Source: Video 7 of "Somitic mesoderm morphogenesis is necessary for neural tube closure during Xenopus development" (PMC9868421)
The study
The authors use living and fixed Xenopus laevis embryos to test how the neural plate and the tissues attached to it, including the underlying somitic mesoderm, influence each other's shaping during neurulation. Tissues are disturbed by targeted injection of morpholinos.

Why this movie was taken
To follow F-actin and apical cell area in neuroepithelial cells lying over somitic mesoderm that received Wee2 morpholino. Wee2 is a cell cycle regulator specific to that mesoderm; it is knocked down to disturb the mesoderm's convergent extension. The neural cells themselves are not the intended target. The embryo expresses Utrophin-GFP, an F-actin marker, filmed live by confocal microscopy at neurula stage. Single small panel in inverted grey, where darker presumably means more F-actin. One frame every 30 s, 102 frames; no clock or scale bar is visible.

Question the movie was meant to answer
How do F-actin at the apical surface and apical cell area behave over time in these cells?

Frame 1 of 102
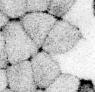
These are superficial neuroepithelial cells of a Xenopus neural plate, their apical faces joined into a sheet by actin-lined junctions. In vertebrate neural plates generally, myosin pulls on two actin pools, the junctional belt and a mesh across the medial apical cortex. Pulsed contractions, if their gains are held between pulses, shrink the apex and help bend the plate, while tension on selected junctions drives neighbour exchange. Here the somitic mesoderm below, not these cells, is the target of the Wee2 knockdown. The movie therefore asks whether cells over mesoderm with disturbed convergent extension still assemble apical actin and reduce their area, since attached tissue could alter the load they work against.

At the start, the cells hold broad polygonal apices, with F-actin concentrated unevenly at their borders. Utrophin-GFP is strong along one short junction and at several vertices where cells meet, but thin and beaded along longer contacts, so tension may also be uneven, though actin alone does not measure it. The medial cortex carries only faint, grainy signal, with no dense patch in the central cells. The nearly blank region beside them is probably cells that received little reporter, so its emptiness does not show absent actin. One frame cannot reveal whether any apex is constricting.

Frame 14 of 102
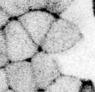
Over about six and a half minutes, the wedge-shaped central cell and its neighbours build F-actin into a cable along the wedge's arched side, while two actin-rich contacts start to shorten. The arch borders three cells beyond it, and the cable forms on two of these contacts: with the middle neighbour, at the crown, and with the next cell, which ends at the wedge's far corner. Utrophin-GFP begins as beads between stronger vertices, thickens first from that corner, then spreads along the arch until it is nearly continuous. The wedge's two side junctions stay thin, so a general change in focus or reporter brightness is an unlikely explanation. New assembly, bundling or actin flow along the cortex could each produce the gain.

The cable probably carries tension, since the contact with the middle neighbour shortens by roughly 15% as it darkens, and the separate short actin-rich junction at the wedge's other corner loses about a fifth of its length. The wedge has not clearly constricted: its apex narrows only slightly while the arched side bows outward. Its medial cortex stays sparse, whereas the cell across the cable holds grainier, denser medial actin and may be pulling on the same border. So these cells can still reinforce junctional actin over the targeted mesoderm, so far without an obvious loss of area.

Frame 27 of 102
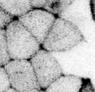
The wedge-shaped cell fires a brief actin pulse that does not lead to clear constriction. Within a minute a grainy cortical mesh appears in its corner beside one side junction. A minute later this has condensed into a thick, kinked strand at that junction, running from the actin-rich vertex, and within another minute and a half the junction is thin again. Such gathering and dispersal fits a local myosin-driven contraction, though myosin is not imaged and actin turnover alone could contribute. The cell across the cable pulses more strongly, with dense medial patches about two and six and a half minutes into the interval.

The wedge keeps roughly its earlier apical area; any lasting loss is a few percent and close to the uncertainty of its borders. The cable stays dark at its crown, where the contact with the middle neighbour continues to shorten and is now about a third shorter than at the start. The arm on the other side of the crown, toward the actin-rich vertex, stays thin.

Meanwhile, the elongated actin-rich junction at the wedge's corner compacts into a single dense node, drawing several cells toward a common vertex, as in early neighbour exchange, but no new contact has formed. These cells can therefore still contract locally and shrink selected junctions; without the control, weak retention of area cannot be attributed to the mesoderm.

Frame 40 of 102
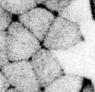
The neuroepithelial cells keep cycling apical actin through short-lived contractile structures while their junctions rearrange. In the cell two places below the wedge-shaped one, a small medial actin streak condenses within about a minute, loosens into a faint arc and is gone by three minutes. Its far border then thickens with F-actin for a minute or two before thinning again. The medial actin may have fed that border, but separate assembly there, or in the neighbour, is equally possible. This cell does not visibly shrink, though part of it lies outside the field.

The wedge's contact with the middle neighbour beyond the arch shrinks to less than half its starting length, so the smooth arch sharpens into a peak and the cable concentrates between this crown and one vertex. The node at the wedge's corner stays compact, so that earlier junction has not reopened in its old direction.

A second vertex, at the wedge's tip, behaves differently: it begins as one spot where the wedge, its two flanking cells and the cell below meet, and stretches into a short strand with two foci. The two flanking cells are probably starting to meet there, parting the wedge from the cell below. Actin remodelling thus goes into contact change here, while the wedge's area stays similar.

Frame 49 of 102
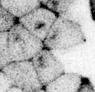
Several neighbouring neuroepithelial cells assemble medial apical actin at nearly the same time, the most widespread pulse so far. For most of the interval their cortices stay sparse. Within the last minute Utrophin-GFP condenses into a compact streak in the wedge, with weaker patches in both flanking cells, the cell below the tip vertex and the cell across the cable. A focus shift could dim the side junctions, but would not readily explain such discrete patches.

Near-synchrony suggests a shared trigger or mechanical coupling. In the Xenopus neural plate, calcium transients control medial contractions described as asynchronous (PMC9340557), and clusters of cells with transients at the same time appear later in folding (PMC12988593); calcium is not imaged here. The wedge's apex is only starting to shrink at this frame, but the cell below has already lost roughly 6% of its apical area before its patch forms, so that loss began without a visible medial pulse.

The wedge's contact with the middle neighbour beyond the arch collapses nearly to a point, leaving the cable along the adjoining contact, which straightens, probably under tension. At the wedge's tip the two foci draw farther apart, with a thin contact between the flanking cells taking shape between them. These are changes in who touches whom, not only in actin amount.

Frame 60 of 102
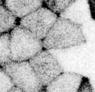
The near-synchronous medial pulse does contract these cells, but most of the shrinkage is given back. The cluster's outline falls by about 7% within a minute or two of the actin peak, then returns nearly to its earlier size by the end of the interval. The wedge-shaped cell's Utrophin-GFP streak loosens and is gone by about two minutes, as the patches in its neighbours disperse into diffuse grain. The cell flanking the wedge across from the compact corner node recovers fully; the wedge and the cell below the tip stay several percent smaller. The pulse therefore generates force, and the weak step is holding the gain.

Afterwards actin shifts toward borders. The flanking cell beside the corner node, the node-side cell, clears its medial cortex and rounds toward the wedge, while F-actin thickens at its far corner and along the adjoining junctions over the last two minutes. This delay and location favour separate junctional assembly over direct transfer from the medial patch.

The two foci at the wedge's tip now bracket a thin contact between the flanking cells, about half as long again as at the pulse, so these cells have become neighbours where one vertex stood. The corner node also stretches crosswise to its former junction, bringing the wedge against the small cell beyond it. Both fit neighbour exchange.

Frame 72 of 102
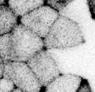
The medial pulses are now smaller and mostly out of step, although two neighbours still coincide. The cell below the node at the wedge's tip gathers a small medial Utrophin-GFP streak within the first minute and loses it over the next. The cell across the cable then builds a dense patch over several minutes, and near its peak the wedge-shaped cell forms its own patch toward the actin-rich corner, which persists for roughly a minute and then fades. Local control by each cell would fit this looser timing, but coupling between the wedge and the cell across the cable remains possible.

The wedge ends no smaller, and its arched side bows slightly further outward. As its patch forms, actin beads return to the previously thin arm of the arch, and its node-side junction sharpens, but separate junctional assembly could explain both.

The contact between the two flanking cells at the wedge's tip persists and lengthens by about a tenth, so their new meeting is stable rather than a passing fluctuation. Actin along the node-side cell's lower border fades and returns within minutes, suggesting turnover rather than steady reinforcement.

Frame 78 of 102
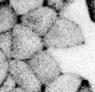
The wedge-shaped cell fires again, within minutes of its last patch fading and at the same place near the actin-rich vertex. Faint grain streaks together there after about two minutes, loosens, then condenses into the densest patch of this interval in the final half minute, as its far side junction gains beads and bows outward. This recurrence favours a local, repeatedly activated contractile site over the shared trigger suggested for the near-synchronous pulse. The wedge looks at most marginally smaller, and the pulse is still building.

The node-side flanking cell gathers diffuse actin along its far side, which gives way to a beaded border as the grain clears. Cortical flow into that junction or separate assembly are both possible.

Below it, a neighbour narrows as the rounded cell at its far side steadily bulges inward. No strong medial actin precedes this, so the narrowing is probably displacement by the expanding cell rather than constriction. The contact between the node's foci persists, slightly longer.

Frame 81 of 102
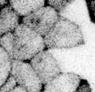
The wedge-shaped cell's pulse peaks within the first 30 seconds, then breaks up, with a small loss of area. Its Utrophin-GFP gathers into a dense medial streak beside the actin-rich vertex, then splits into two small foci over the next minute. Over the same minute and a half the wedge loses roughly 5% of its apex and the outline of the cell cluster draws in by a few percent, so this pulse also pulls on its surroundings; whether the loss is kept is not yet visible. The beads on its far side junction fade into diffuse grain, so that junctional gain was not held.

As the wedge declines, weaker medial patches appear in the node-side cell and then in the cell below the node. This order could reflect mechanical or chemical coupling, but independent pulses would look the same with so few events.

Meanwhile, the corner where those two cells meet the neighbour below steadily gains F-actin, turning from a thin strand into a compact bar. Local assembly or bundling probably reinforces it, though some shortening is possible. The node's two foci draw further apart as the flanking cells' contact lengthens to about twice its extent at the near-synchronous pulse, so the new neighbour contact keeps growing.

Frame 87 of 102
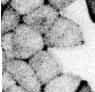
The wedge-shaped cell restarts medial actin assembly at a different place while its apex stays slightly reduced. Its two foci beside the actin-rich vertex disperse within about a minute. Utrophin-GFP then gathers as a looser mesh farther across the apex, toward its middle, and lasts through the final minute and a half. This weakens my idea of one fixed contractile site and suggests that activation, or the cortex itself, moves within the apex. The apex remains several percent smaller than before these pulses began; with actin still assembled, this is sustained pull rather than proof of a ratchet, and blurred borders limit the estimate.

The clearest change held for minutes is junctional. The compact bar below the node-side cell extends along that cell's lower border, first as beads, then as a nearly continuous cable after about a minute and a half. This spread favours assembly or bundling over the shortening I considered earlier.

The neighbour beneath widens again as the rounded cell recedes toward the field edge, supporting displacement rather than constriction, though drift may contribute. The contact between the flanking cells at the wedge's tip stays long. Actin reinforcement thus continues, with only a modest change in area.

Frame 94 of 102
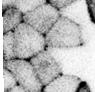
The wedge-shaped cell's second medial site also proves transient, its apex relaxes, and contractile-looking activity moves to neighbouring cells. Its mesh condenses toward the apex centre within about 30 seconds, loosens by two minutes and leaves only faint grain near the node by the end. As the actin clears, the apex regains most of the several percent it had lost, so that reduction was not held. The side junction with the flanking cell across from the node-side cell ends straighter and sharper, which could mean tension along it or simply local assembly.

As the wedge clears, the cell below the node builds a diffuse medial patch over the last minute or so, while beads thicken its border with the next cell. The small cell at the wedge's actin-rich vertex also gains cortical actin. This order allows coupling but does not show it.

The cable under the node-side cell remains, so junctional actin here outlasts the medial pulses. The short junction at the actin-rich vertex, now the contact between the wedge and the small corner cell, loses actin and lengthens slightly. This fits a new contact growing as its actin disperses, and so a neighbour exchange that has gone past its compact vertex. The flanking cells also remain joined at the wedge's tip.

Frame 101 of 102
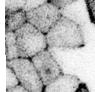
The cells end the movie still cycling apical actin, with only slow, modest loss of area. In the cell below the node, the diffuse medial patch loosens by about a minute and a half. Its Utrophin-GFP then condenses into a compact focus in the last 30 seconds, probably a new contraction whose outcome falls beyond this frame. The wedge, the node-side cell and the cell below each end a few percent smaller than at the start of this interval, without a strong medial patch in the wedge or node-side cell to account for it.

The small cell touching both the wedge and the node-side cell, at their corner away from the wedge's tip, clears its medial cortex within a minute and rounds up. Its rim then thickens and partly breaks up by the end. This order fits actin flowing outward, but separate junctional assembly is equally possible. Its border with the wedge has lengthened further, consolidating their new contact.

The far corner of the flanking cell across from the node-side cell grows from a dot into a short bar over two minutes, while that cell's junction with the wedge becomes looser and beaded. The cable under the node-side cell also becomes patchier, so its persistence was only relative. The flanking cells' own contact is at its longest yet. Actin assembly and neighbour change clearly continue over the targeted mesoderm; blaming poor retention on the knockdown still requires the control.

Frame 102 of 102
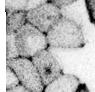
The cell below the node is building a real medial pulse. In this last half minute its compact Utrophin-GFP focus darkens and spreads into a small star-shaped patch. Actin has probably gathered from the surrounding cortex, assembled in place, or both, as myosin-driven contraction would produce. The cell's corners hold nearly the same spacing, so any area loss has not begun or is too small to see, and the recording ends before the outcome.

Several borders lose definition together: the node-side cell's contacts with the small corner cell and with the cell below the node, and the wedge's junction with the flanking cell across from it. A slight local focus change could explain this, so I would not call it disassembly. The flanking cells stay joined at the wedge's tip.

Over 50 minutes, then, these cells repeatedly assembled medial and junctional F-actin. Medial pulses shrank the apices a little and most of that was given back, leaving the wedge, the node-side cell and the cell below roughly 15–20% smaller and the opposite flanking cell almost unchanged. Over the same time several cells changed neighbours. Force generation and junction remodelling therefore persist while retention of constriction is weak; whether the mesoderm is responsible needs the control.

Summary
These neuroepithelial cells probably pull on two connected actin pools: a medial cortex that can shrink the apex, and junctional belts that set shape and neighbours. Myosin and tension were not imaged. From 0 to 6.5 min, the wedge cell and its neighbours thickened an arched cable, whose crown, the wedge's contact with a middle neighbour, then shortened from about 11 min onward almost to a point by 24 min. Medial pulses followed: a brief one in the wedge at 7–10 min alongside stronger ones across the cable, a near-synchronous multicellular one at 23.5–25 min, then repeated pulses in changing cells, with a focus still building at 50.5 min. Most dispersed within minutes.

Neighbour relations changed throughout. A second actin-rich junction, at the wedge's corner, compacted to a node by about 13–20 min and then opened crosswise into a growing contact between the wedge and the small corner cell. At the wedge's tip one vertex split into two foci, and the contact between the flanking cells roughly doubled from 24 to 50 min.

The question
Largely answered for these few cells. Medial F-actin is pulsatile and short-lived (frames 49–60, 72–81 and 102), while junctional F-actin can last longer but is also remodelled (14, 40, 87 and 101). Pulses do reduce area, but briefly: around frame 49 the cell cluster shrank about 7% within a minute or two and recovered almost fully within about six, and the wedge dipped again by several percent at frames 79–88 before mostly relaxing. Over the movie the wedge lost about 15%, the node-side cell about 19%, the cell below about 16% and the opposite flanking cell about 3%; the node-side value is least certain because its far border is faint. In the control recording the same measurement finds two cells losing about 60% in roughly 27–40 min. Retention rather than pulsing therefore looks weak over Wee2-depleted mesoderm, though one recording of each, not matched for position or stage, cannot prove the cause.

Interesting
First, two contacts that lie in a similar direction collapse (frames 1, 27, 40 and 49) while two contacts running across them grow (49, 72 and 102). This suggests that oriented neighbour exchange continues over disturbed mesoderm. I am confident of the collapses and growth, less so of the orientation relative to the body axis. Membrane labelling, cell tracking and junction ablation would test it.

Second, several cells pulsed nearly together around frame 49, and two coincided again near frame 69. A calcium transient or mechanical coupling could explain this; with so few events, confidence is low. Simultaneous calcium and actin imaging, plus calcium uncaging or chelation, would separate these.

Third, the wedge's medial actin recurred beside one vertex, then formed elsewhere (frames 72–87). Local activation may move, or the cortex may flow. I am confident of the shift, not its cause. Rho and myosin reporters with flow tracking would help.

